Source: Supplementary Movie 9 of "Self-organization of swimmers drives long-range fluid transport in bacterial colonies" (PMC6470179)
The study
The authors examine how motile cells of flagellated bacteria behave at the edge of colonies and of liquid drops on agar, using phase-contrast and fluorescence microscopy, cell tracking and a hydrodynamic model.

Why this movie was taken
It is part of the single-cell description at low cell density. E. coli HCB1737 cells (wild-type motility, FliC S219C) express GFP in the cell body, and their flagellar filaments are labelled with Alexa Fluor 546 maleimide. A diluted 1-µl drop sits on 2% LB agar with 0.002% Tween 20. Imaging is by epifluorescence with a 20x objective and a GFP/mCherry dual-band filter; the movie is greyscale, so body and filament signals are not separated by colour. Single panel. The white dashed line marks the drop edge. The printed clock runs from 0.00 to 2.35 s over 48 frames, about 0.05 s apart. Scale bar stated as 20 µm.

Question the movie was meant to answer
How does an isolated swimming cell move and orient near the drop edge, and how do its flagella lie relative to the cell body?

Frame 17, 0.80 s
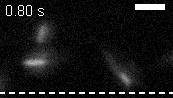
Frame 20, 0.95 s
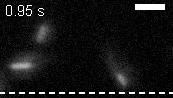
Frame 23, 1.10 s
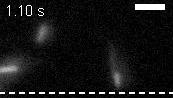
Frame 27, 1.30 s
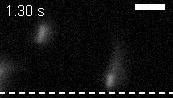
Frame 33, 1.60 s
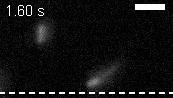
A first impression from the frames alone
The clockwise sidestep and turn that start the pivot almost vanish once the cell is parallel to the edge. Seen: while pointing at the edge (about 0.85-1.30 s) the body slides to the cell's own right at roughly a fifth to a quarter of its free swimming speed, and body and tail turn clockwise at very roughly 100 degrees/s through perpendicular. Once parallel (about 1.9-2.35 s), the same rightward slip would carry the body inward by about a body length or more, and the same turn would swing the tail to the edge side. Neither happens: the body centre keeps its distance or creeps slightly closer, and the tail settles a few degrees inward. Established: body-bundle counter-rotation beside one surface should turn a cell steadily at any heading. Inference: the chiral drive is cancelled or switched off by heading. The wide bundle may be excluded from the thinnest liquid, capillarity may press the body outward, or agar and air torques may cancel in a film this thin. A heading-dependent balance would make edge-following a trapped state with one handedness.

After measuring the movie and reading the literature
Edge-hitting bacterium stops turning once nearly parallel
In the one E. coli encounter filmed, a cell that hit the rim of a drop swung clockwise at about 115 degrees per second, then stopped turning just before it was parallel and ran along the rim; why it stops is not shown.

One E. coli swims to the rim of a shallow drop, stalls, swings clockwise and runs off with the rim on its left. The first reader noted that the sideways slide and the clockwise turn seem to vanish once the cell is parallel. A swimmer that kept turning right should curl back into the drop.

The cause cannot be settled here: it needs many encounters and a view of height, and there is one cell and none. What can be measured is this. Facing the rim, the cell turns at 111-120 deg/s and slides to its right at 20 um/s while a stuck cell stays still. The turn then fades to within error of zero over the last nine frames: 14-16 degrees of change from frame 33, where 83 were expected. The stop is real for this cell. The loss of slide is not established. The nose ends pitched 8-13 degrees outward, so relative to its own axis the cell still slips right at 9-18 um/s, and free cells vary too much to serve as a control.

Other movies are mixed. Four P. mirabilis tracks run along the edge with little turning, among neighbours. One B. subtilis cell turns straight through parallel at 246 deg/s and leaves. The trapped state is therefore not general.

I first favoured a torque that depends on how hard the cell presses into the rim. A further test weakened that: a constant turn that simply switches off at about 1.75 s fits better, and a constant drive opposed near parallel fits as well or better. The nose stays 4.4-5.3 um from the line throughout, so the cell has not left the barrier. My leading guess, at 40%, is that the rim opposes the last part of the swing. The main ordinary rival comes from the paper: in its Supplementary Fig. 4, raising the bundle from 0.4 to 1 um cuts the turning speed from about 2.4 to 0.11 rad/s.

The paper reports the turn and the edge run, calls the angular speed constant during the turn, and pins the nose in its model. Here the nose slides at 25-32 um/s while turning. E. coli in lanes follow right-hand walls, and surface slip can straighten their paths in simulation. What remains new is small: one cell, one arrest, on a left-hand liquid edge. Absolute speeds are doubtful because the bar and frame rate conflict with the optics and Methods. The paper's 15 E. coli encounters, plotted as turning rate against heading, would decide.

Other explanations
1. Bundle rises from the agar (about 25%). Supplementary Fig. 4: the paper's own model drops from about 2.4 rad/s at 0.4 um to 0.11 at 1 um, so a rise of a few tenths of a micron would suffice. For: free cells hardly circle. Against: the film should be thinnest here; no height signal (body peak 103-118; body width 6.8+-0.2 px in stall, 7.4-8.1 after, within blur).
2. Drive gated by pressing, rate proportional to sin(angle into the edge) (about 18%). For: beats a constant rate and constant plus sin(2*angle) (tail AIC 87 against 157, 157). Against: a plain switch-off in time at about 1.75-1.8 s fits better (tail 73 against 87, body 108 against 115), and the opposing-band model is as good or better.
3. An event in time unrelated to heading, for example a motor or bundle change (about 10%): best tail fit; no visible tumble.
4. Local flow, drift or tracking artefact (about 7%): stuck cell still to 0.1 um/s; no repeated frames; no tracer next to the rim.
A rate that falls with swimming speed fits worst (AIC 171-192).

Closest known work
Nearest: PMC6470179 itself (opened) - same cell, CW turn and edge run; left over is only that the turn stops 8-13 deg short of parallel in this cell, and that the nose slides. PMC13078776 (opened): E. coli in lanes follow right-hand sidewalls because of CW circling; left-wall cells have an added right-turning escape rate; its simulation simply aligns cells with the wall. Here the followed boundary is on the left and is a liquid wedge. PMC4438609 (opened): simulated curvature CW, straight or CCW with surface slip; no edge. Abstracts only: PMC5822344 (CCW at air-liquid interface), PMC4876399 (sperm in corners).

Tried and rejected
My first reading, pressing-gated torque as the leading cause, was withdrawn: time switch-off and opposing-band models fit as well or better. Rejected: stage drift; constant rate for the whole encounter; constant drive plus steric sin(2*angle); speed-dependent rate. Unusable: Movie 10 first segmentation before frame 12, replaced by structure tensor, poor at frame 11; P. mirabilis focal pivot; crab angles of free cells as a control; Movie 2; tail width after frame 38, where the dashed line enters the window.

